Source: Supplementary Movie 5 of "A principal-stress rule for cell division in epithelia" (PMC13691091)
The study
The authors film epithelial cell sheets in culture as they grow, measure the forces and stresses within them, and ask how these relate to the orientation and timing of cell division.

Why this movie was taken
It follows cell cycle phase in living, unconfined MDCK-II cells (dog kidney epithelium) carrying the FUCCI cell cycle reporter. No drug treatment is stated. Phase contrast (grey) is overlaid with the nuclear reporter: magenta marks G1/G0, green marks S-G2-M. There are two panels side by side. The left panel runs in time; the right panel shows 00:00 in both the first and last frames and appears to be a fixed copy of the starting image for comparison. The printed clock runs from 00:00 to 40:10, read here as hours:minutes. Over 242 frames this means about 10 min per frame, although the legend says 5 min, so the true interval is unsure. Scale bar 80 µm.

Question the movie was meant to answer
How are cells distributed between the two reporter states across the monolayer, and does this change over time in culture?

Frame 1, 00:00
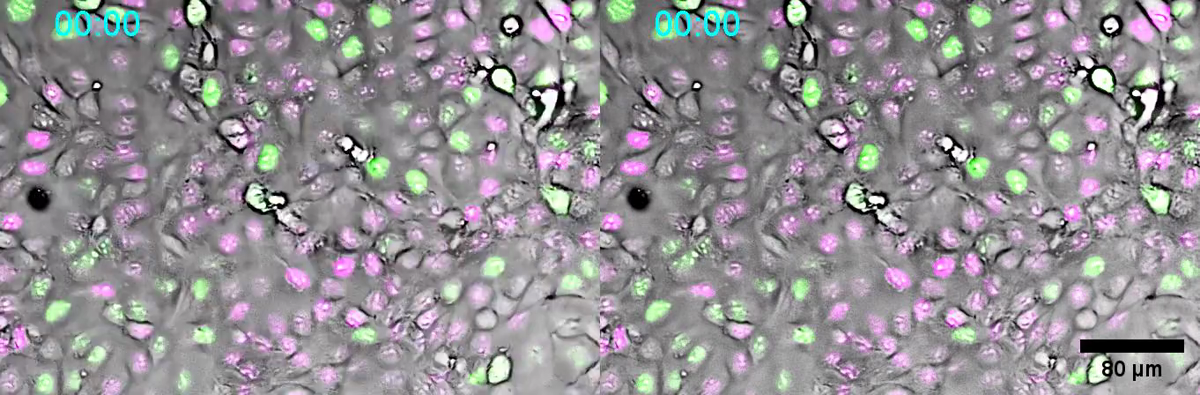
These MDCK-II cells form a continuous kidney epithelial sheet, in which cells grip the substrate through focal adhesions and one another through cadherin junctions coupled to contractile actomyosin. Tension and crowding can therefore pass between neighbours. In other epithelial work, stretch promotes cell division, whereas crowding drives live cells to extrude [PMC12571905], and the dense core of large MDCK sheets almost stops cycling [PMC7498264]. FUCCI reads each cell's phase through timed protein destruction: in standard versions, a Cdt1 fragment accumulates in G1/G0 and is degraded around S phase, while a geminin fragment builds up through S-G2-M until APC/C removes it around mitotic exit. The experiment asks whether the balance between these states shifts as the culture ages.

At the start the sheet is already confluent, with no free edge in view, and is cycling asynchronously. G1/G0 nuclei make up about two thirds of the labelled nuclei, but S-G2-M nuclei are scattered among them, often directly beside G1/G0 neighbours, so no single phase domain dominates. Many nuclei carry only weak or speckled reporter, which could mean early G1, a G1/S transition or low expression. A few rounded, refractile cells sit on the layer. One carrying S-G2-M reporter could be mitotic. The unlabelled bright bodies, some of them paired, could be fresh daughters or dying cells; a single frame cannot separate these.

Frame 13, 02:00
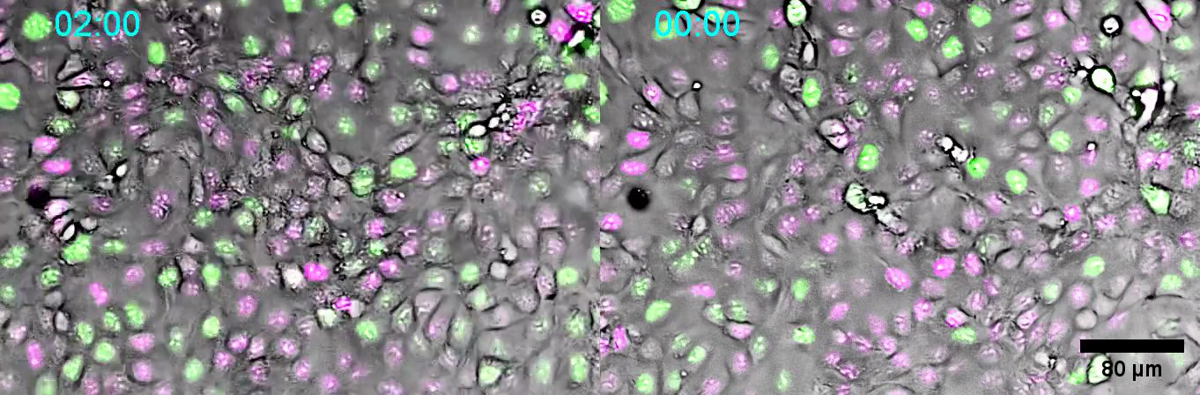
Cells are completing mitosis throughout the sheet, so the first two hours add cells. Beside the dark round body near one edge of the field, an S-G2-M cell rounds up, becomes a pair of compact, refractile bodies within about 20 min, then begins to flatten. Two other nearby cells follow the same sequence. The rounding reflects mitotic cortical tension and reduced substrate adhesion; respreading follows division. Several bright pairs present at 00:00 also flatten back into the layer, so they were living daughters.

Other cells are leaving G1. Of two strongly labelled G1/G0 neighbours near the middle of the sheet, one pales from about 01:00 and is mixed by 01:30, while its partner keeps full label. That fits geminin-type probe rising as Cdt1-type probe is lost, and shows that adjacent cells do not share one timing. Counted S-G2-M nuclei rise from 56 to about 80 over these two hours while labelled G1/G0 nuclei fall slightly, so entry into S phase already outpaces division, although improving contrast may add to the count. Nuclei draw closer together in places, probably through local cell movement and added daughters, but the sheet still mixes both states.

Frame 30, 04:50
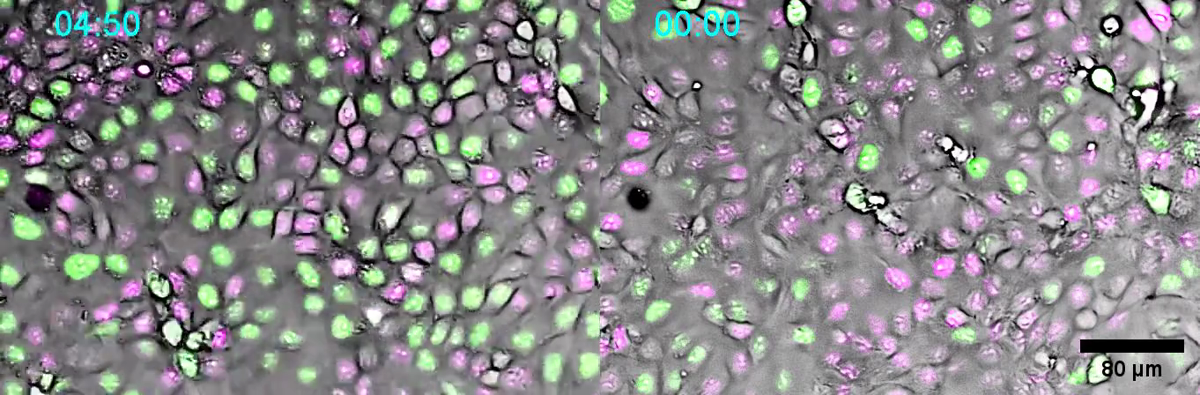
More cells are entering S phase, shifting the sheet toward S-G2-M while division continues. One isolated, speckled G1/G0 nucleus keeps its label until about 03:20, turns mixed by 03:50 and carries mainly S-G2-M reporter by 04:20. The cell touching the dark body also passes through a mixed state, where it stays for more than two hours. Such overlap fits the G1/S transition, with geminin-type probe accumulating before Cdt1-type probe is fully destroyed. Speckled reporter therefore does not by itself mark a newly divided cell.

Below that cell, an S-G2-M cell rounds up by 02:30 with a band across it, probably a metaphase plate, and by 03:00 has been replaced by two pale daughters, consistent with APC/C destroying geminin-type probe. More rounded, refractile S-G2-M cells appear nearby at 04:50, probably entering mitosis.

Toward the middle of the sheet, many G1/G0 cells now sit in compact, polygonal groups, perhaps reflecting crowding or recent divisions. S-G2-M nuclei now equal labelled G1/G0 nuclei in number, about 113 each, although sharper focus may exaggerate both the compaction and the increase.

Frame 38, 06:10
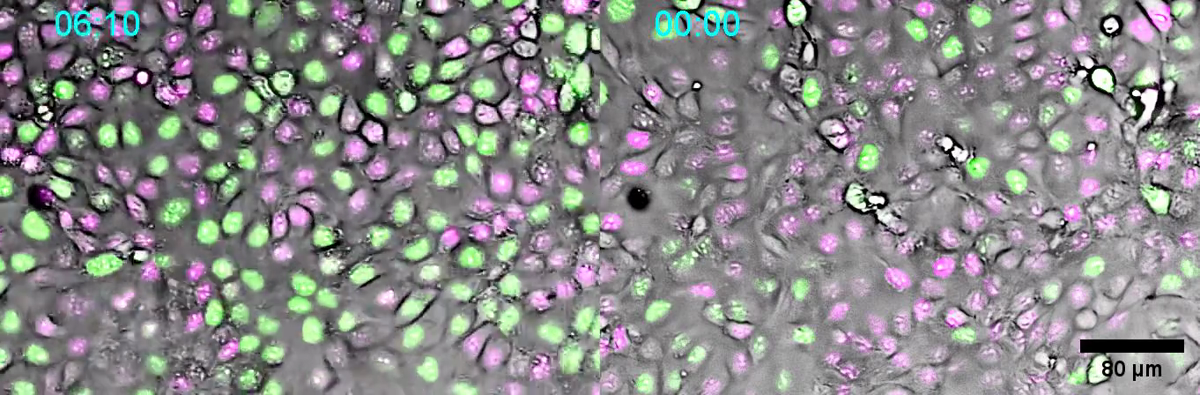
Neighbouring cells are crossing from G1 into S phase one after another, so part of the sheet's shift toward S-G2-M comes from cells changing state in place. Near the middle of the sheet, two G1/G0 nuclei become mixed, then lean toward S-G2-M reporter by about 06:00. Two already mixed nuclei complete the same change, while a strongly labelled G1/G0 neighbour only begins to fade. The overlap lasts at least an hour and up to two or more, consistent with gradual geminin-type probe build-up and Cdt1-type probe destruction. Two other nearby cells stay in G1/G0, so shared surroundings do not impose one timing; local mechanics may still bias it.

Close by, an S-G2-M cell rounds and becomes beaded by 05:20 and two refractile, unlabelled bodies occupy its place by 05:40. They fade into the layer within half an hour and leave no lasting debris, so division is more likely than death. The rounded group I thought was entering mitosis gives way to weak, speckled cells; division is possible, but its granularity leaves death open. Some polygonal G1/G0 groups loosen, so that compaction was not a stable crowded state.

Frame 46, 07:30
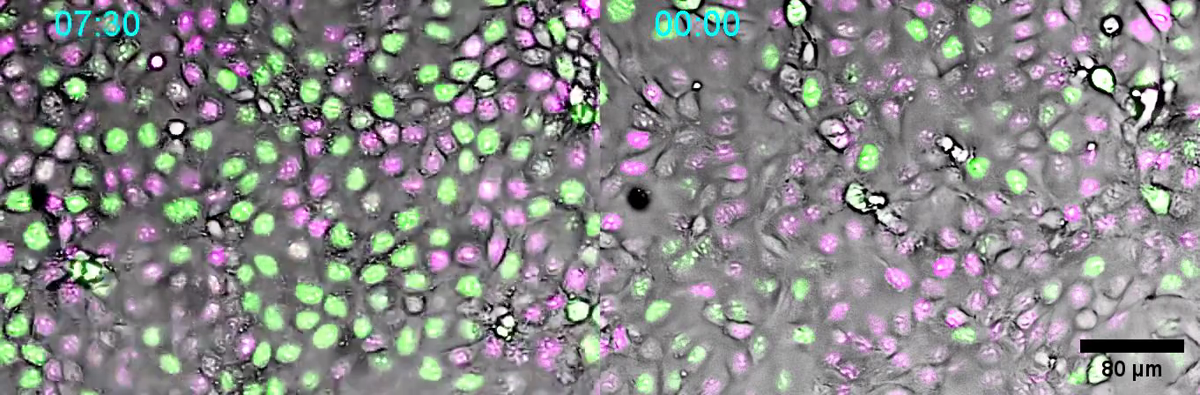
Several S-G2-M cells enter mitosis close together in time near the dark body, so the S-G2-M pool is now losing cells to division as others join it. An unusually large cell shows the sequence best. Its nucleus rounds at about 06:50, and by 07:00 reporter fills the swollen outline, suggesting nuclear envelope breakdown has released the probe into the cytoplasm. A bright bar crosses it at 07:20, probably a metaphase plate, and by 07:30 it is broken into refractile pieces. Anaphase is likely, but its size and irregular pieces leave faulty division or death open.

Above it, a smaller S-G2-M cell blurs and rounds, then is replaced by two refractile, unlabelled bodies at 07:20. That rapid loss fits APC/C-driven destruction of the geminin-type probe.

Nearby, two adjacent G1/G0 nuclei pale together into a mixed state, probably approaching S phase; they may be sisters, though their origin was not followed. Entry and exit thus continue side by side, without sheet-wide synchrony.

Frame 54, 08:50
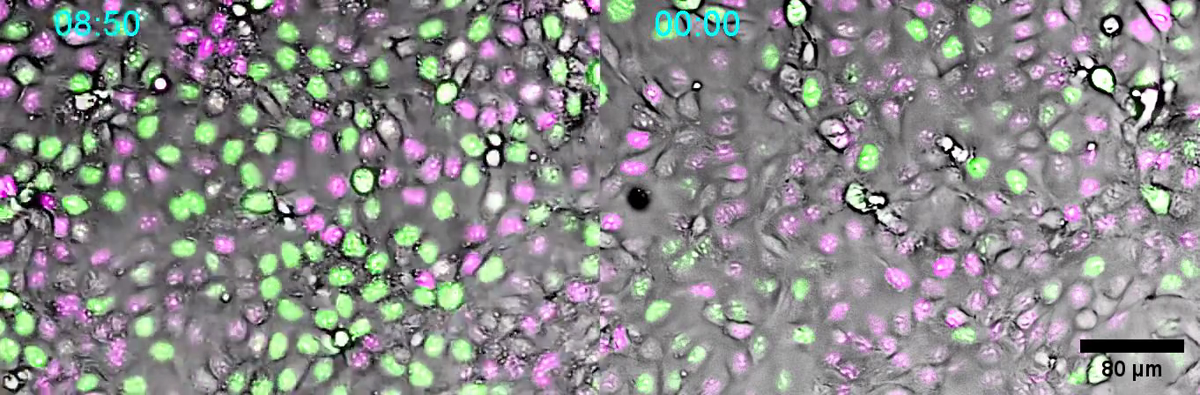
The sheet is at the crest of its S-phase wave, and the central S-G2-M cluster begins to feed cells into mitosis. S-G2-M nuclei peak around 08:00, when they slightly outnumber labelled G1/G0 nuclei, and then stop rising. At least four neighbouring cells divide or near division within about an hour, staggered rather than in unison. One cell's reporter spreads beyond the nuclear outline at 08:00, as expected at nuclear envelope breakdown, condenses by 08:10-08:20, and gives way to small unlabelled bodies by 08:40. An adjacent cell becomes two refractile, unlabelled bodies at 08:10 that respread within half an hour. Rounded neighbours follow, and one above the cluster is still round and labelled at 08:50. Shared timing could reflect common ancestry or local tension; the movie does not separate these.

A pair that formed around 07:40 flattens by 08:00 yet stays almost unlabelled at 08:50, so daughters probably need over an hour to rebuild Cdt1-type probe; in other MDCK FUCCI sheets, cells just after mitosis are also dark [PMC7498264]. Two mixed nuclei become weakly S-G2-M, so entry continues beside division. The unusually large cell gave two compact bodies at 07:40, favouring division over death.

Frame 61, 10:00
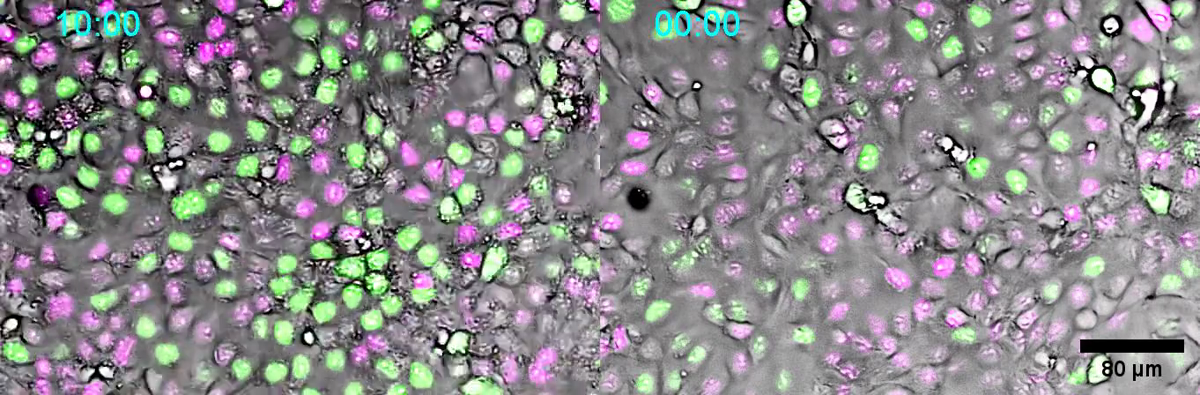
The S-G2-M cluster keeps feeding cells into mitosis, and early-G1 daughters are accumulating around it. The rounded cell above the cluster stays labelled until about 09:10, becomes two refractile, unlabelled bodies at 09:20, and leaves two flattened, pale cells by 09:50. It was round for at least 20 min, yet its label vanished within about 10 min, consistent with geminin-type probe being destroyed abruptly once APC/C is activated. At least three neighbours lose label in the same way around 09:20-09:50; for the one at the cluster's upper edge, daughters are not yet clear among its refractile pieces at 10:00.

The daughters are still nearly unlabelled, so FUCCI temporarily undercounts G1 cells. Beside the cluster, a mixed nucleus becomes weakly S-G2-M by 09:40, showing continued entry into S phase. Many cluster cells remain labelled and some draw closer together, so release into mitosis is still gradual. Local packing could raise stress on later divisions, but stress is not measured here.

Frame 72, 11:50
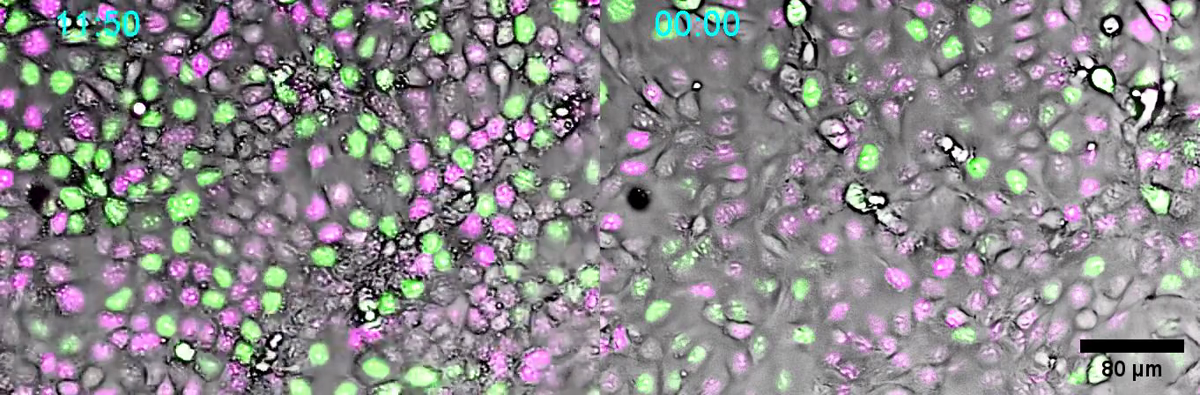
The central S-G2-M cluster now largely empties through mitosis. Its cells pack together and several round up by 10:20-10:40, then the label disappears from one side of the cluster to the other, leaving pale, granular cells by 11:10. Abrupt geminin-type probe destruction at mitotic exit fits this best, though the crowded, refractile remains could include dying cells. A few labelled cells persist at its lower edge. A second, smaller group follows: one cell is round and labelled at 11:00-11:10 and gives unlabelled refractile bodies by 11:30, while a neighbour has rounded and is still labelled at 11:50.

Beside the cluster, several pale nuclei slowly gain G1/G0 reporter, as expected if early-G1 cells are rebuilding Cdt1-type probe. Among them, one G1/G0 nucleus fades from 10:20, passes through a mixed state, and is weakly S-G2-M by 11:50, so entry into S phase continues. S-G2-M cells near the dark body now draw together, perhaps a local contraction or the next dividing group.

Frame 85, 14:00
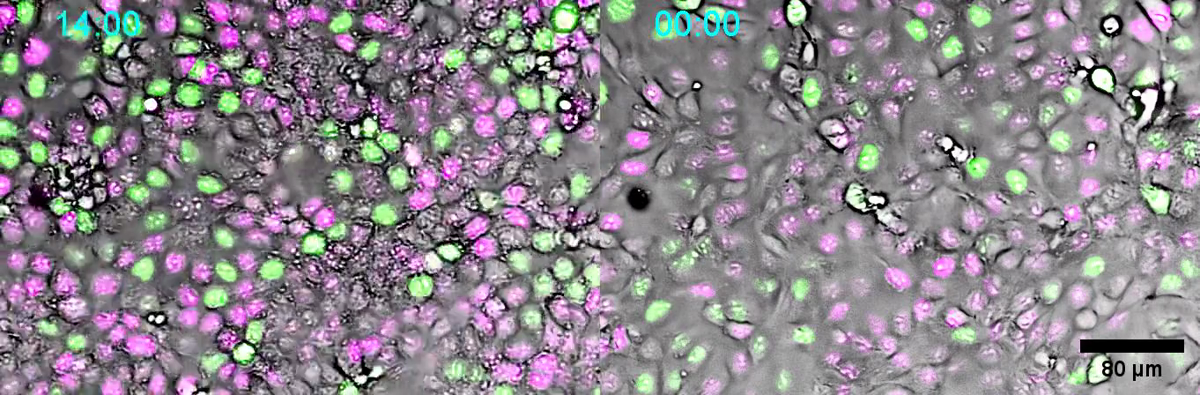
The S-G2-M cells that drew together beside the dark body were the next dividing group, and nearly all of them pass through mitosis within about two hours. Two become elongated, refractile, unlabelled bodies by 12:10 that begin flattening by 12:30. The others round up between 12:30 and 13:20, and label persists in one until 13:50. By 14:00 a tight nest of small, pale cells remains, consistent with APC/C clearing geminin-type probe cell by cell. Some of the refractile material could be dying cells. Above the nest, one labelled cell at 13:00 gives two unlabelled bodies at 13:20 and two flattened daughters by 13:40.

A large neighbour does something different. It is the nucleus that entered S phase at about 04:00, and it loses its S-G2-M label over 12:30-13:10 without rounding or leaving a second nucleus, then stays in place, beaded, with faint G1/G0 reporter by 14:00. Geminin-type probe has therefore been destroyed without a visible division, so the cell probably left G2 or an abortive mitosis with doubled DNA.

Across the sheet, S-G2-M nuclei now look sparser, while pale cells in the earlier central division zone gain weak G1/G0 reporter. The balance is probably swinging back toward G1 because clustered divisions outpace new S-phase entry; crowding-induced arrest cannot yet be inferred.

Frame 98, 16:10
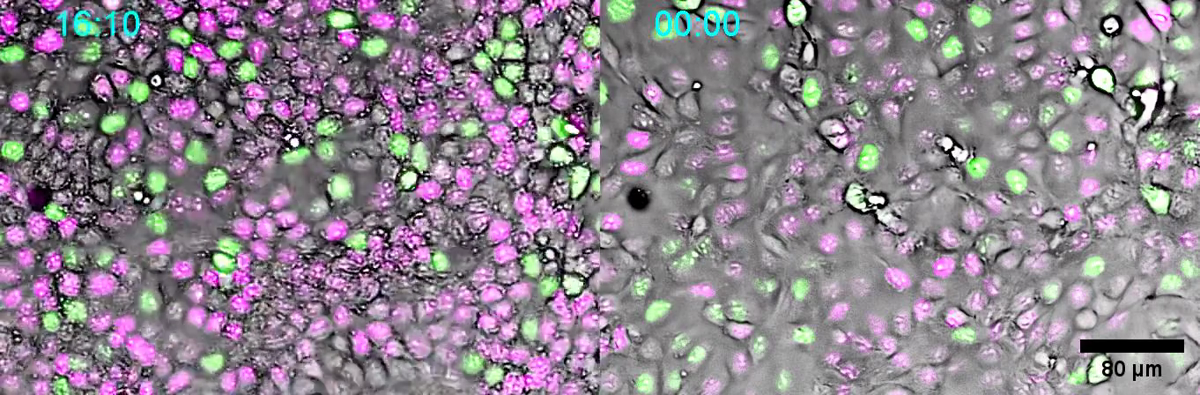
The sheet is moving into a G1-rich state as daughters of the recent division wave settle and rebuild Cdt1-type probe while S-G2-M cells keep leaving through mitosis. Beside the dark body, the refractile nest flattens into pale, polygonal cells by 15:30-16:10, so most of that material was living daughters rather than dying cells. Many remain nearly unlabelled two hours or more after losing geminin-type probe, so recovery is slow. In the lower middle of the sheet, granular pale cells gain speckled G1/G0 reporter.

Divisions continue singly around the nest. One S-G2-M cell below it is round at 14:10-14:20 and has lost its label by 14:40. Another to its right rounds at 15:40-15:50 and gives two unlabelled, refractile bodies at 16:10. Groups toward the opposite edge lose about a third of their labelled nuclei by 16:10.

The large nucleus that lost its label without dividing survives beside the nest and gains steadily more G1/G0 reporter. It has thus gone from S-G2-M back to a G1-like state as a single nucleus, which fits mitotic slippage or an endocycle rather than death. Next to the nest, a speckled nucleus turns weakly S-G2-M, so entry has slowed relative to exit but not stopped. Fresh daughters in early G1 could explain the shift without crowding-induced arrest.

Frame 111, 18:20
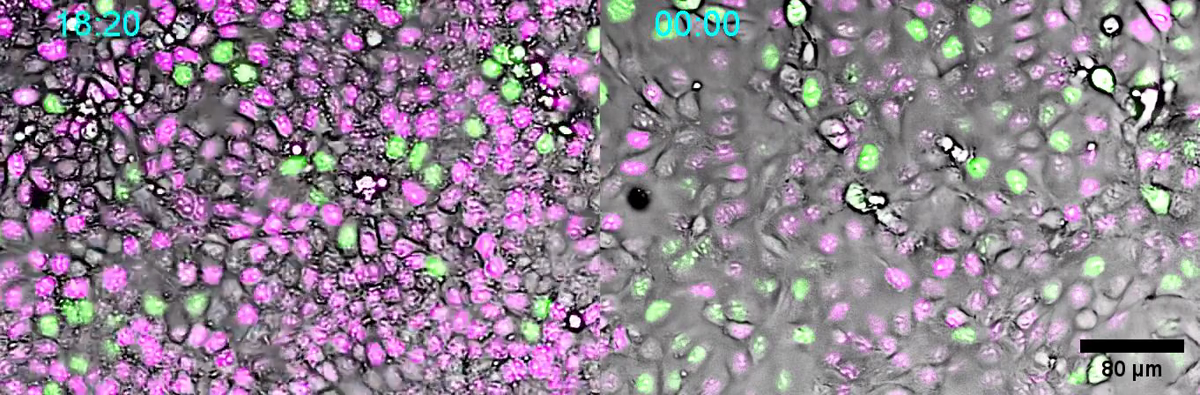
The sheet becomes still richer in G1 as remaining S-G2-M cells divide and earlier daughters rebuild Cdt1-type probe: counted S-G2-M nuclei nearly halve, from 63 to 35. The cell touching the dark body rounds by 17:50 and has lost its geminin-type probe by 18:00. Another, toward the nearest edge of the field, gives two unlabelled bodies by 18:20.

Cells are now also being lost. In the middle of the sheet, a large, speckled G1/G0 cell is still flat at 17:00; by 17:10 it is one bright, refractile body with neighbours drawn out radially toward it, and it then breaks up without ever respreading. That rosette fits extrusion: in other epithelial work, the extruding cell and its neighbours contract actomyosin to eject it apically [PMC12571905]. An S-G2-M cell stretched beside it loses its label by about 17:50; its fate is unclear.

Above the old nest, a speckled nucleus gains S-G2-M reporter until 17:50, then refractile bodies occupy its place at 18:00 and appear fragmented by 18:20, while G1/G0 neighbours narrow into wedges pointing toward them. This may be a second extrusion, though division beside it could contribute to the bodies. Cell loss may therefore be starting to offset division, though crowding as its cause is unproven.

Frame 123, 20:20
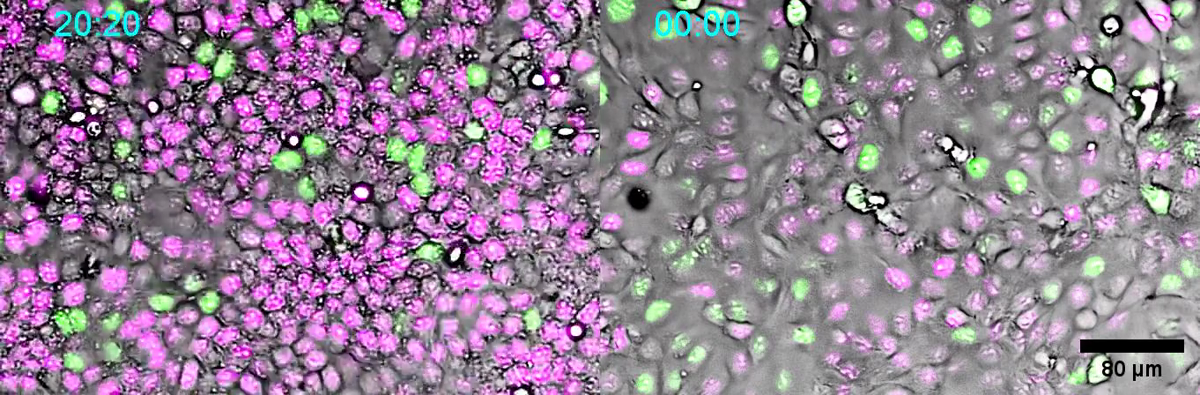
The sheet moves further toward G1/G0 mainly because earlier daughters strengthen Cdt1-type probe; the S-G2-M pool itself now holds near 35 nuclei, with divisions roughly matched by new entry. The cluster near the far edge of the field loses most of its labelled nuclei and leaves pale cells by 20:20. Above the sheet's middle, one round S-G2-M cell loses its label by 18:40 and forms two pale daughters that are flattening by 19:20, and a neighbour's label disappears between 19:20 and 19:40, probably also at mitotic exit. Between them, a pale nucleus that was faintly G1/G0 at 18:30 turns mixed and is S-G2-M by about 19:40-20:20, so S-phase entry continues within a few cell widths of division.

Cell death now looks firmer. The refractile material in the middle of the sheet compacts into one round body by 19:20 and stays that way for an hour, as expected of an extruded cell rather than respreading daughters. A similar body persists above the old nest.

Cells also close up a flat, sparsely nucleated area between them by 19:40, so local packing rises there while another flat area opens near the dark body. Crowding is therefore uneven, and G1 arrest remains unproven.

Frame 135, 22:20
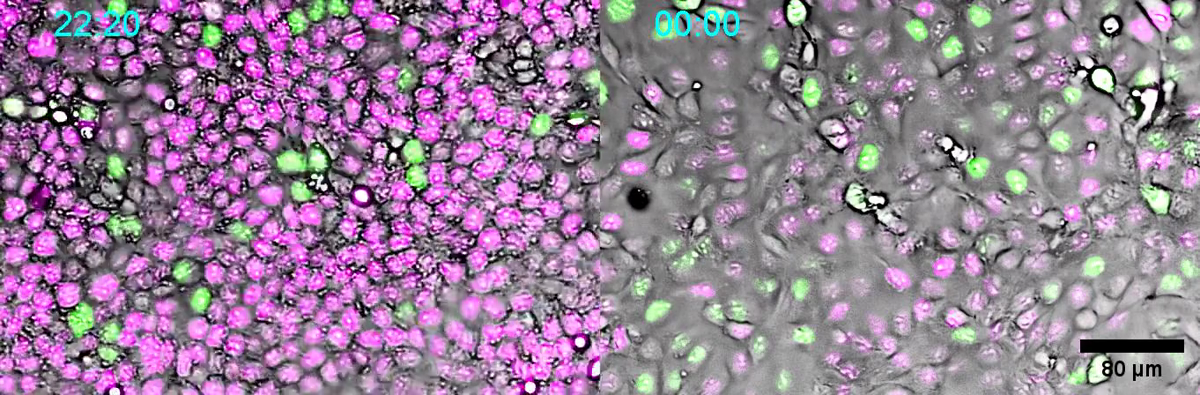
Most of the sheet is settling into G1/G0, but a small fraction still cycles, so any arrest is not sheet-wide. Daughters of the earlier divisions, seen as pale or speckled nuclei around the middle, now carry strong, even Cdt1-type probe. Beside the old nest, both transitions occur almost side by side. A speckled, nearly unlabelled nucleus gains weak S-G2-M reporter by 21:00 and carries it clearly by 22:20, showing fresh S-phase entry. The S-G2-M cell touching it fades from 21:40 and leaves small, pale bodies by 22:20, probably daughters after APC/C activation. Above the nest, another S-G2-M cell enlarges and loses its label between 22:00 and 22:20, though older refractile bodies there obscure its fate.

The new S-phase nucleus borders the flat area near the dark body, which neighbours fill by 22:20. Locally low packing might have favoured its entry, but one cell cannot show this. The central S-G2-M trio stays labelled beside fragmenting refractile material, probably a dying cell.

